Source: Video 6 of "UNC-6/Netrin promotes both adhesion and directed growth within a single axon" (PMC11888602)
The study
The authors film axons growing in living, levamisole-anaesthetised L2 larvae and test what the guidance cue UNC-6/Netrin, its receptor UNC-40/DCC and related genes do.

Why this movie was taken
It shows the PDE neuron in an unc-6(ev400) null mutant carrying Pmec-7::unc-6. This transgene makes UNC-6 fused to a transmembrane domain, so it cannot diffuse, in mechanosensory neurons whose axons include the ventral sublateral nerve cord (vSLNC), a small tract running along the body. The ventral nerve cord (VNC) lies further ventral. Single grey panel, presumably the Plin-32::mCherry-PH membrane marker used for PDE; in the paper's wild-type images PVD and PDE glial cells are also seen. Cells and tracts are not labelled here. Ventral is probably down (not marked). A red circle in the last frame is not explained. Spinning-disk confocal, one image every 3 min; printed clock 0 to 204 min. Scale bar 5 µm.

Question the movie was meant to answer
How does the PDE axon behave over time when the only UNC-6 is membrane-tethered at the vSLNC?

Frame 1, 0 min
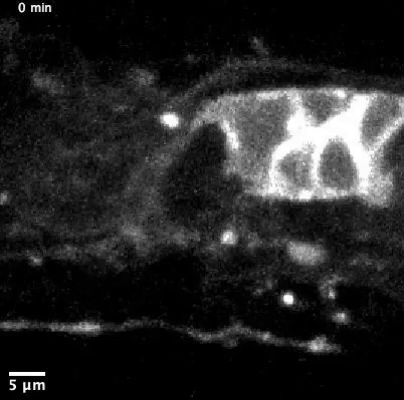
The system is the postdeirid, a lateral cluster of sister and cousin cells that includes the dopaminergic neuron PDE and its glia. PDE normally sends an axon ventrally to the ventral nerve cord (VNC), where it turns and branches along the cord. UNC-6/Netrin made by ventral cells guides it through the receptor UNC-40/DCC, which biases where the neuron builds actin-rich protrusions. Here diffusible UNC-6 is gone, and the only supply is anchored to axons including the ventral sublateral cord, part-way along the route. The test is whether PDE can respond to a cue that it probably has to touch, and what it does on reaching it.

At 0 min PDE seems to be before or at the very start of axon outgrowth. The PH marker outlines several tightly packed cells, brightest where neighbouring membranes abut, and I cannot tell which is PDE. Their ventral border is nearly smooth, with only a hazy lobe at one ventral corner, and no continuous process crosses the roughly 20 µm to a labelled longitudinal tract near the body edge, probably the VNC. The spots in between could be bits of other processes or autofluorescent granules. The sublateral cord, and the UNC-6 on it, cannot be identified here.

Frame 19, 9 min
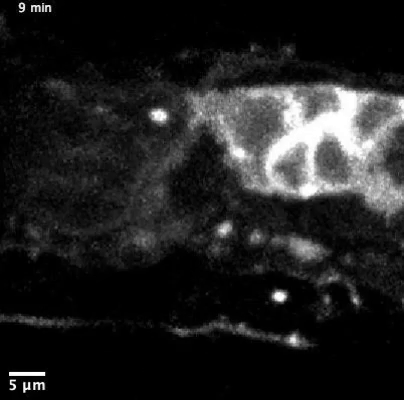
One cell at the ventral corner of the cluster is pushing its membrane outward. The hazy lobe seen at 0 min has broadened and advanced about 2 µm ventrally relative to its neighbours, ending in a faint short spike at 9 min. The rest of the ventral border stays smooth, so protrusion is local. Its diffuse, broad form suggests a thin sheet like a lamellipodium, probably driven by actin polymerisation, rather than a consolidated axon. It may be PDE starting outgrowth, but a spreading PVD or glial cell, or a change in focal plane, could look similar.

Whichever cell it is, the lobe is still far from the ventral tract, with no visible link to any membrane that could carry tethered UNC-6. This early bulging therefore need not reflect contact with the cue.

Nearer the tract, small fragments now appear as a thin arched process. It has no visible connection to the cluster, so it probably belongs to another labelled cell.

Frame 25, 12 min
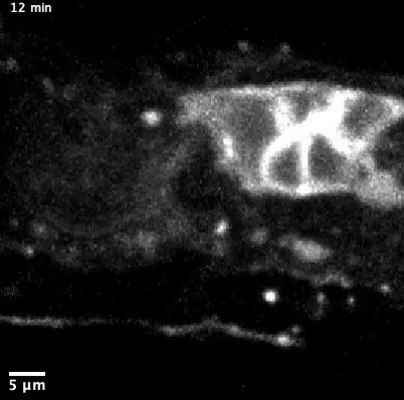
The protruding cell holds its ventral lobe but does not extend it. Between 9 and 12 min the lobe stays broad and diffuse at the same corner of the cluster, its edge becomes rounder, and the short spike is no longer visible. Relative to its neighbours the front gains no ground. If the spike was a filopodium, it probably retracted within one interval, as exploratory actin protrusions often do, but it was faint enough that a slight focal change could also hide it. The lobe's persistence makes a real, local spread of membrane more likely than a passing blur, though it still does not identify the cell as PDE.

No process reaches from the lobe toward the ventral tract, so there is still no sign of contact with tethered UNC-6. The arched process near the tract now looks broken into a short segment and separate spots. It may be moving partly out of focus, so I would not call this breakage or retraction.

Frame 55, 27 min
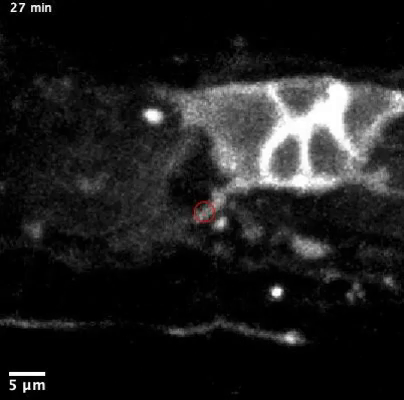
PDE has probably begun axon outgrowth, from the corner of the cluster opposite the lobe. The ventral border there is still smooth at 18 min; faint membrane lies just below it at 21 min, and by 27 min a thin process joins the border and reaches about 6 µm away. The red circle seems to be the authors' mark of its tip. The marked point moves about 3 µm, mostly ventrally, from 21 to 24 min, then about 2.5 µm along the body axis with almost no ventral gain.

Such a start and turn suggest a growth cone extending by actin-driven protrusion but not yet fixed on a ventral course. Tethered UNC-6 may not have been touched, though an unseen sublateral cord could equally deflect the tip. The tip is still some 16 µm from the ventral tract.

The earlier lobe has thinned and faded, so my suggestion that it was PDE's outgrowth now looks unlikely. The bright spot beside the new process was present at 12 min and is not new growth.

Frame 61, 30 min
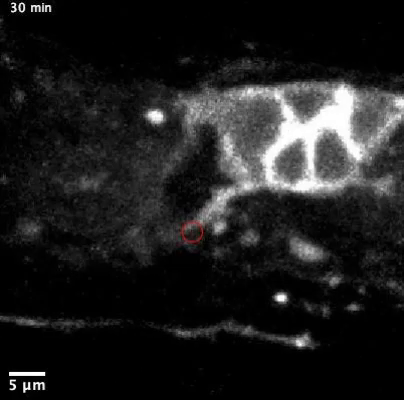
PDE's presumed axon is now extending decisively. By 30 min the thin, patchy process of 27 min has become a continuous, thicker membrane strand joined to the ventral border of the cluster, and the marked tip has advanced about 3 µm in 3 min relative to nearby cells and granules. Growth is diagonal, roughly as much ventral as along the body axis, so the nearly sideways step before 27 min was a brief wander. Membrane is probably being added behind the front as the shaft consolidates, although a slight focal change could exaggerate the thickening.

The strand fades into background near the circle, so the leading edge is probably thin, and its exact end is uncertain. It remains about 13 µm short of the ventral tract. Ventral progress without identifiable contact with tethered UNC-6 could reflect other cues or an intrinsic ventral bias, but the unseen sublateral cord may already be within reach of fine protrusions.

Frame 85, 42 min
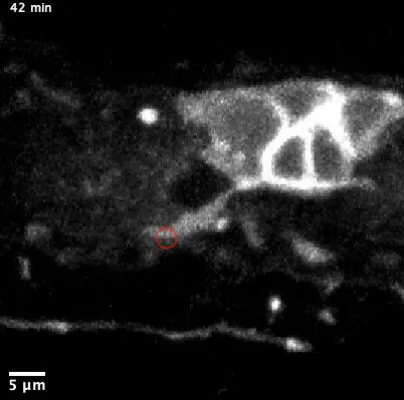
PDE's presumed axon has slowed and is advancing mainly along the body axis, so calling its growth "decisive" and its earlier sideways step a "brief wander" was premature. Corrected for tissue drift, its marked tip makes no headway from 30 to 33 min, advances about 1 µm mostly ventrally by 36 min, moves about 2 µm nearly sideways by 39 min, then pauses. The net ventral gain is only about 1 µm in 12 min, leaving the tip some 13 µm from the presumed VNC.

The axon also widens toward its end while staying narrow at its base, as if membrane is spreading into a broad growth cone. Its actin protrusion is probably active but weakly biased ventrally, as lack of diffusible UNC-6 could produce. Alternatively, its front may be touching tethered UNC-6 on the unseen sublateral cord, where adhesion could slow and redirect it. A single pause and turn cannot separate these explanations.

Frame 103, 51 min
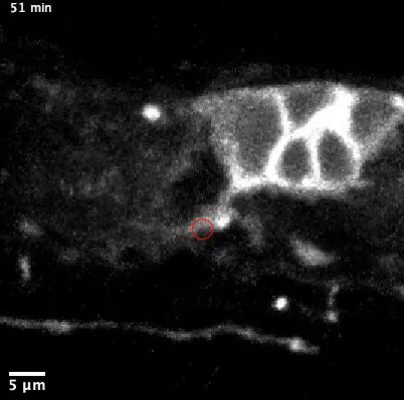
PDE's presumed axon gains sideways, then pulls back sharply without losing its whole front. The marked tip is nearly still to 45 min and moves about 2 µm along the body axis by 48 min with almost no ventral gain. The mark then withdraws roughly 6 µm toward the cluster by 51 min, as the bright part of the sheet narrows to a short, steep stub ending near the old bright spot, about 14 µm from the presumed VNC. Only about half of the membrane signal along the distal path is lost, and a faint remnant still lies there. The cluster stays equally sharp, so a general loss of focus is unlikely, though a small local change could exaggerate the withdrawal.

Such a rapid pull-back probably reflects lost adhesion or protrusion, with contractile actomyosin pulling membrane back. It argues against this front being stably anchored by tethered UNC-6, although brief contact remains possible. The shaft bends at the bright spot by 45 min and the withdrawal stops near it, so a local attachment there may hold the stub, perhaps as a base for regrowth.

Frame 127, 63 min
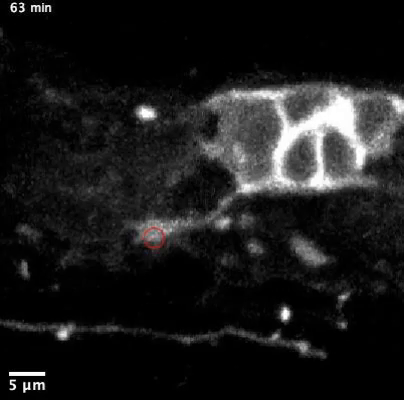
PDE's presumed axon regrows from the stub, again mostly along the body axis. Relative to the nearby granule, its marked point advances about 3.5 µm by 54 min and 2 µm by 57 min, stalls to 60 min, then gains another 2 µm by 63 min. This roughly recovers the lost length, but the net ventral gain is only about 1 µm, leaving it about 14 µm from the presumed VNC. A thin finger extends beyond the mark along the body axis at 60 min, and by 63 min the end is broader and diffuse, consistent with an actin-driven growth cone exploring ahead and then spreading.

Growing sideways twice at about the same level suggests a longitudinal substrate, possibly the unseen sublateral cord with tethered UNC-6. Weak ventral guidance would look similar. So would membrane refilling the faint remnant left at 51 min, which fits the sheet's signal returning to its former strength within one 3-min interval. The bend persists beside the granule, but the shaft now appears separate from it, weakening my attachment idea.

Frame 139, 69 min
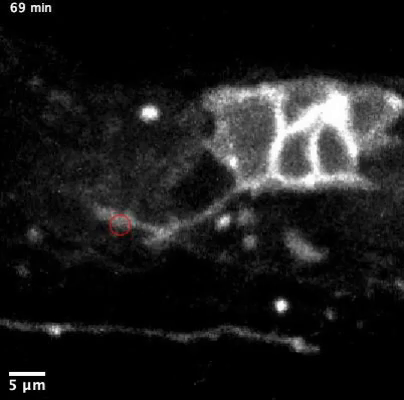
PDE's presumed axon is now splitting its front, sending its longest protrusion along the body axis and slightly dorsally, away from the VNC. By 66 min the broad end seen at 63 min is compact membrane with a thin extension. The marked point has jumped about 5 µm, roughly 3 µm of it dorsal, then moves only about 1 µm ventrally by 69 min. A finger now runs some 4 µm beyond the mark, while a short ventral lobe persists at the fork, about 12-13 µm from the presumed VNC.

Actin protrusion is therefore probably vigorous but poorly biased ventrally, as loss of diffusible UNC-6 could produce. The finger rises more steeply than the VNC, which weakens my suggestion that the front follows a longitudinal tract, though the lobe could still be touching the unseen sublateral cord.

The shaft has straightened and lost its bend beside the granule, perhaps pulled taut by the front, so attachment there is now unlikely.

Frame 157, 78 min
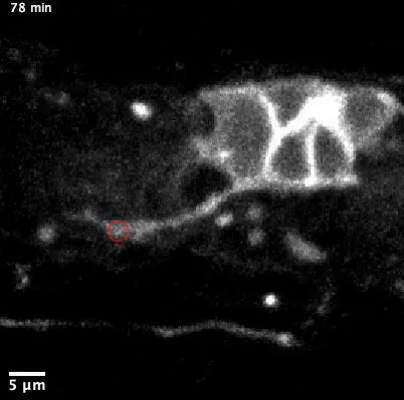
PDE's presumed axon resolves the 69 min fork without making a ventral turn: it draws its membrane into one swollen front that again points along the body axis. The ventral lobe is no longer distinct by 72 min. Relative to the nearby granule, the marked point then advances about 2.5 µm to 75 min, nearly all longitudinal. By 78 min the mark sits about 2 µm back and 2 µm more ventral, but a thin finger reaches some 7 µm beyond it, so this is probably a new marking of the growth-cone body rather than axon retraction.

The finger now slopes only gently dorsally, so its steep rise at 69 min was weak evidence against a longitudinal substrate. The front remains about 13 µm from the presumed VNC. Actin-driven protrusion seems plentiful but still poorly biased ventrally; adhesion to tethered UNC-6 on an unseen sublateral cord could also hold growth at this level. The shaft is continuous and thicker near its base, suggesting consolidation, though focus may contribute.

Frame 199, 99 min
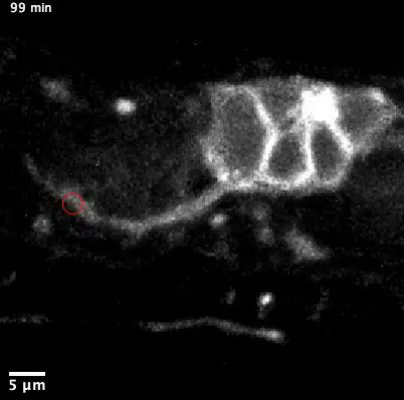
PDE's presumed axon turns away from the VNC, and its shaft now forms a smooth arc that descends from the cluster and then climbs dorsally. Relative to the nearby granule, the marked front advances about 2 µm by 81 min, nearly stalls to 84 min and creeps to 90 min. It then surges about 4 µm diagonally dorsal by 93 min. At 99 min the mark sits about 1 µm back, but a thin finger reaches some 9 µm beyond it, steeply dorsal, so the front is probably still exploring.

Protrusion and growth are therefore working, but without a lasting ventral bias, as loss of diffusible UNC-6 could produce. The front is now about 16 µm from the presumed VNC. Its departure weakens my 78 min idea that tethered UNC-6 holds growth at this level, though it may never have touched that cue. The arc could instead follow the contour of an unlabelled neighbouring cell.

The swelling behind the front at 84 min has evened into a continuous shaft by 99 min, probably by consolidation, though focus could contribute.

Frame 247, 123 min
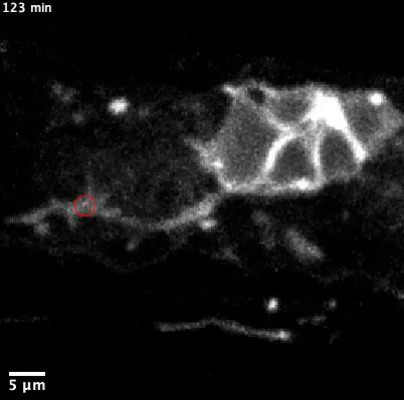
PDE's presumed axon abandons its dorsal course and rebuilds its front along the body axis, so the dorsal turn at 99 min was not lasting. The steep finger is shorter and fainter by 102 min, and by 105 min the front is a broad sheet with only a small dorsal point left. This narrows by 111 min, then by 114 min sends out a longitudinal process with a forked tip. By 117 min the process extends some 10 µm beyond the mark, as far as the edge of the field, so its full length may be hidden. The mark's backward shift is probably re-marking, since membrane continues past it.

By 123 min, short spikes point dorsally and ventrally around the mark, and one ventral spur leaves the shaft, while the leading process stays some 14 µm from the presumed VNC. This suggests vigorous actin protrusion that is selected poorly by direction, as loss of diffusible UNC-6 could produce. Return to this level revives the possibility of a longitudinal substrate, including tethered UNC-6, but contact remains unseen. The shaft is patchier behind the front, through thinning or focus.

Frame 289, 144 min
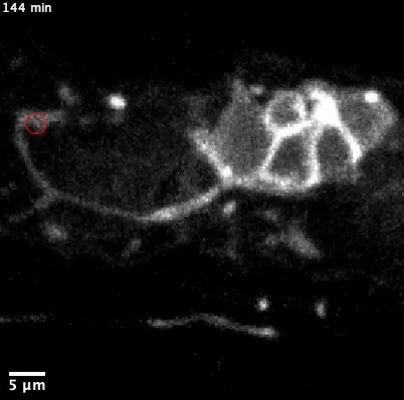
PDE's presumed axon now sends its growth dorsally, away from the VNC, by favouring one arm of a fork. At 129 min the front has both a thin longitudinal arm and a dorsal finger; by 132 min the dorsal arm dominates, and at 135 min it carries a broad growth cone. The mark then climbs about 10 µm by 141 min, roughly 5 µm in each 3-min interval, and slips back about 1 µm by 144 min, ending some 27 µm from the presumed VNC. The tip has hooked back toward the cluster.

Actin protrusion and extension therefore work well, but their direction is wrong. In HSN neurons of *unc-6(ev400)* mutants, UNC-40::GFP is spread evenly around the cell, and it polarises to varying sides only when *unc-53* is also lost (PMC3863414). Similarly weak UNC-40 polarity may let any side of PDE's front win here. Contour-following is an alternative, since the shaft and dorsal arm trace the margin of a dim oval profile, probably a neighbouring cell.

A faint ventral arm at the bend by 144 min shows that the original direction is not fully abandoned, but any hold by tethered UNC-6 looks weak. The ventral "spur" at 123 min persists as a detached spot, so it was probably not axonal.

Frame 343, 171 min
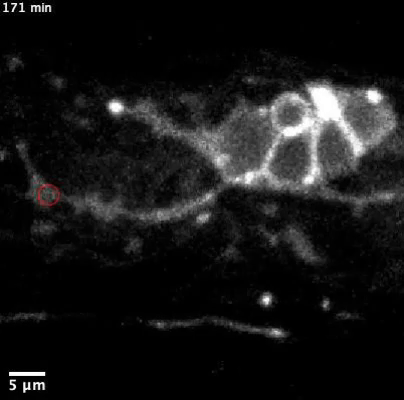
PDE's presumed axon gives up its dorsal course. The marked body of the front holds its height to 150 min, then backs down the arm, reaching the bend by 165 min and lying about 10 µm more ventral at 171 min. A thin hooked strand, at times branched, stays stretched dorsally to 165 min, and a shortened arm remains at 171 min, so this is not complete collapse. The shaft behind the bend broadens from 162 min, as if withdrawn membrane collects there, probably through lost adhesion and actomyosin contraction. The faint ventral arm does not become a growing branch, leaving the front about 17 µm from the presumed VNC. Misdirected growth is thus reversible, but retraction has not restored ventral guidance, and stable capture by tethered UNC-6 remains unseen.

Meanwhile, the cluster sends out two more processes along the body axis. One leaves the flank facing this axon by 147 min and runs about 10 µm along the dorsal side of the dim oval profile. A similar flank process grows in the paper's wild-type movie, so it is probably normal postdeirid development. The other runs the opposite way, appears by 156 min and leaves the field by 162 min. Either could belong to PVD, which normally extends primary dendrites along the body (PMC8290545), but the marker cannot distinguish cells, and focus may exaggerate their speed.

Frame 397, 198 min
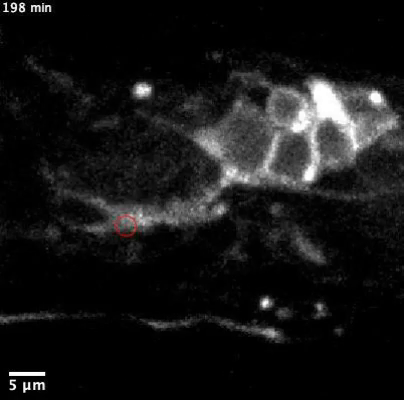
PDE's presumed axon moves its active front back toward the cluster and begins rebuilding there. The swollen membrane behind the bend shifts proximally by 180 min, and by 183 min it forms a broad sheet reaching the shaft granule. The mark jumps back about 9 µm between these times, but the old distal arm persists as a thin strand, so the jump is probably re-marking of the growth-cone body rather than shaft loss. Actin-driven spreading has probably restarted from the proximal shaft as the misdirected arm loses membrane.

The new front then creeps outward about 3 µm by 198 min, forked into the old arm, now shorter and fainter, and a more ventral arm running mostly along the body axis. It again lies about 13 µm from the presumed VNC. Returning to this level keeps a longitudinal substrate, perhaps with tethered UNC-6, possible, but the axon's own curved path could also explain it. The ventral shift alone does not demonstrate restored guidance.

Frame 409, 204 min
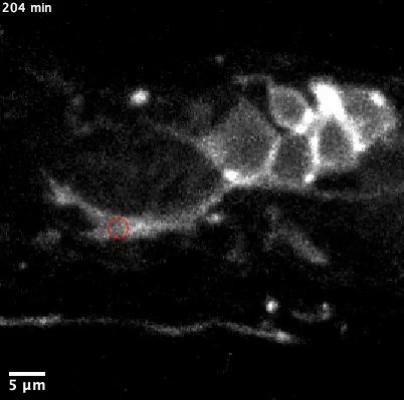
PDE's presumed axon ends the movie by reinvesting in its dorsal arm rather than the more ventral one. The arm brightens near its base by 201 min, and by 204 min carries a swelling about 9 µm beyond the mark with a thin tip ahead. Meanwhile the ventral arm shrinks to a short nub and the proximal sheet narrows, leaving the granule. Membrane has probably shifted outward into a new growth cone, although focus could contribute to the brightening. The dorsal arm's fading by 198 min was therefore temporary.

The mark barely moves and remains about 14 µm from the presumed VNC, so the axon never visibly reaches it in 204 min. Growth, withdrawal and re-forking all work, but no ventral direction lasts, consistent with tethered UNC-6 failing to replace diffusible UNC-6 here. In the paper's wild-type movie, over a similar gap, the front spreads along the body axis about 8 µm from the VNC, probably on the sublateral cord, before moving on. Here the shaft keeps some 5 µm more dorsal, so the level it returns to may lie short of that cord. Without a labelled cord in this animal, contact with tethered UNC-6 cannot be excluded.

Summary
PDE normally uses UNC-40/DCC to read UNC-6/Netrin and grow its axon to the VNC. Here the only UNC-6 is tethered to membranes, including the unseen vSLNC. The presumed PDE axon left the cluster at 21–27 min, became a continuous strand by 30 min, then spread sideways about 13 µm short of the presumed VNC. It partly withdrew at 51 min, regrew by 63 min and forked at 69 min. It turned dorsally by 99 min, rebuilt along the body axis by 123 min, then climbed dorsally to 141 min before backing down by 171 min. From 183 min it rebuilt a front nearer the cluster, and by 204 min favoured its dorsal arm again.

Actin-driven protrusion, extension and retraction thus probably remained functional, but no ventral direction lasted. From about 69 min the shaft's lowest part stayed at about one level, some 4–5 µm ventral to the cluster and 13–14 µm from the VNC, through every excursion. Something may hold it there, but the shaft also traces the edge of a dim oval profile, probably a neighbouring cell.

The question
With tethered UNC-6, this axon grows about a quarter of the way, stays near one level and sends protrusions along the body axis and dorsally without reaching the VNC. The movie answers partly. Failure to continue ventrally is clear from 69, 123 and 204 min. Retention by adhesion to the vSLNC is not shown. In the paper's wild-type movie, where the gap from cluster to VNC is also about 19 µm, the PDE front spreads along the body axis about 8 µm from the VNC, probably at the vSLNC. In its *unc-6* null panel the front spreads about 5 µm away. Here the shaft stops well dorsal of both, so it may never have reached the cord carrying the cue. Animals differ in stage and tilt, and the vSLNC is unlabelled in all of them, so contact cannot be excluded. Deciding needs a labelled vSLNC and many animals with and without the transgene.

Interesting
1. The axon alternates between competing arms: the dorsal arm shrinks by 198 min, then swells by 204 min. Arms may compete for actin regulators or membrane, with UNC-40 poorly polarised, as it is in HSN of *unc-6* mutants (PMC3863414). Confidence: high for the switching, low for the cause. Test: image UNC-40::GFP and F-actin together in PDE.

2. The axon's arc follows the dim oval profile, and a separate process from the cluster's flank runs along the opposite side of it from 147 min. About 5–6 µm ventral to the shaft lies a faint contour where a dim band ends, perhaps the edge between epidermis and muscle. The axon never visibly crosses it, whereas the *unc-6* null axon in the paper's comparison movie crosses a similar edge. The cell and the edge could guide or confine growth. Confidence: moderate for the paths, low for the cause. Test: label seam cells, epidermis, muscle and vSLNC in 3D.

3. One cell of the packed cluster rounds up and parts from its neighbours from about 132 min. It stays round, about 6 µm across, to about 186 min, and is less regular by 204 min. It neither divides nor visibly shrinks, so loosening of contacts during differentiation is likelier than mitosis or death, though focus or anaesthesia could contribute. Confidence: moderate for the change, low for the cause. Test: 3D imaging with cell-specific and junction markers, in wild type too.

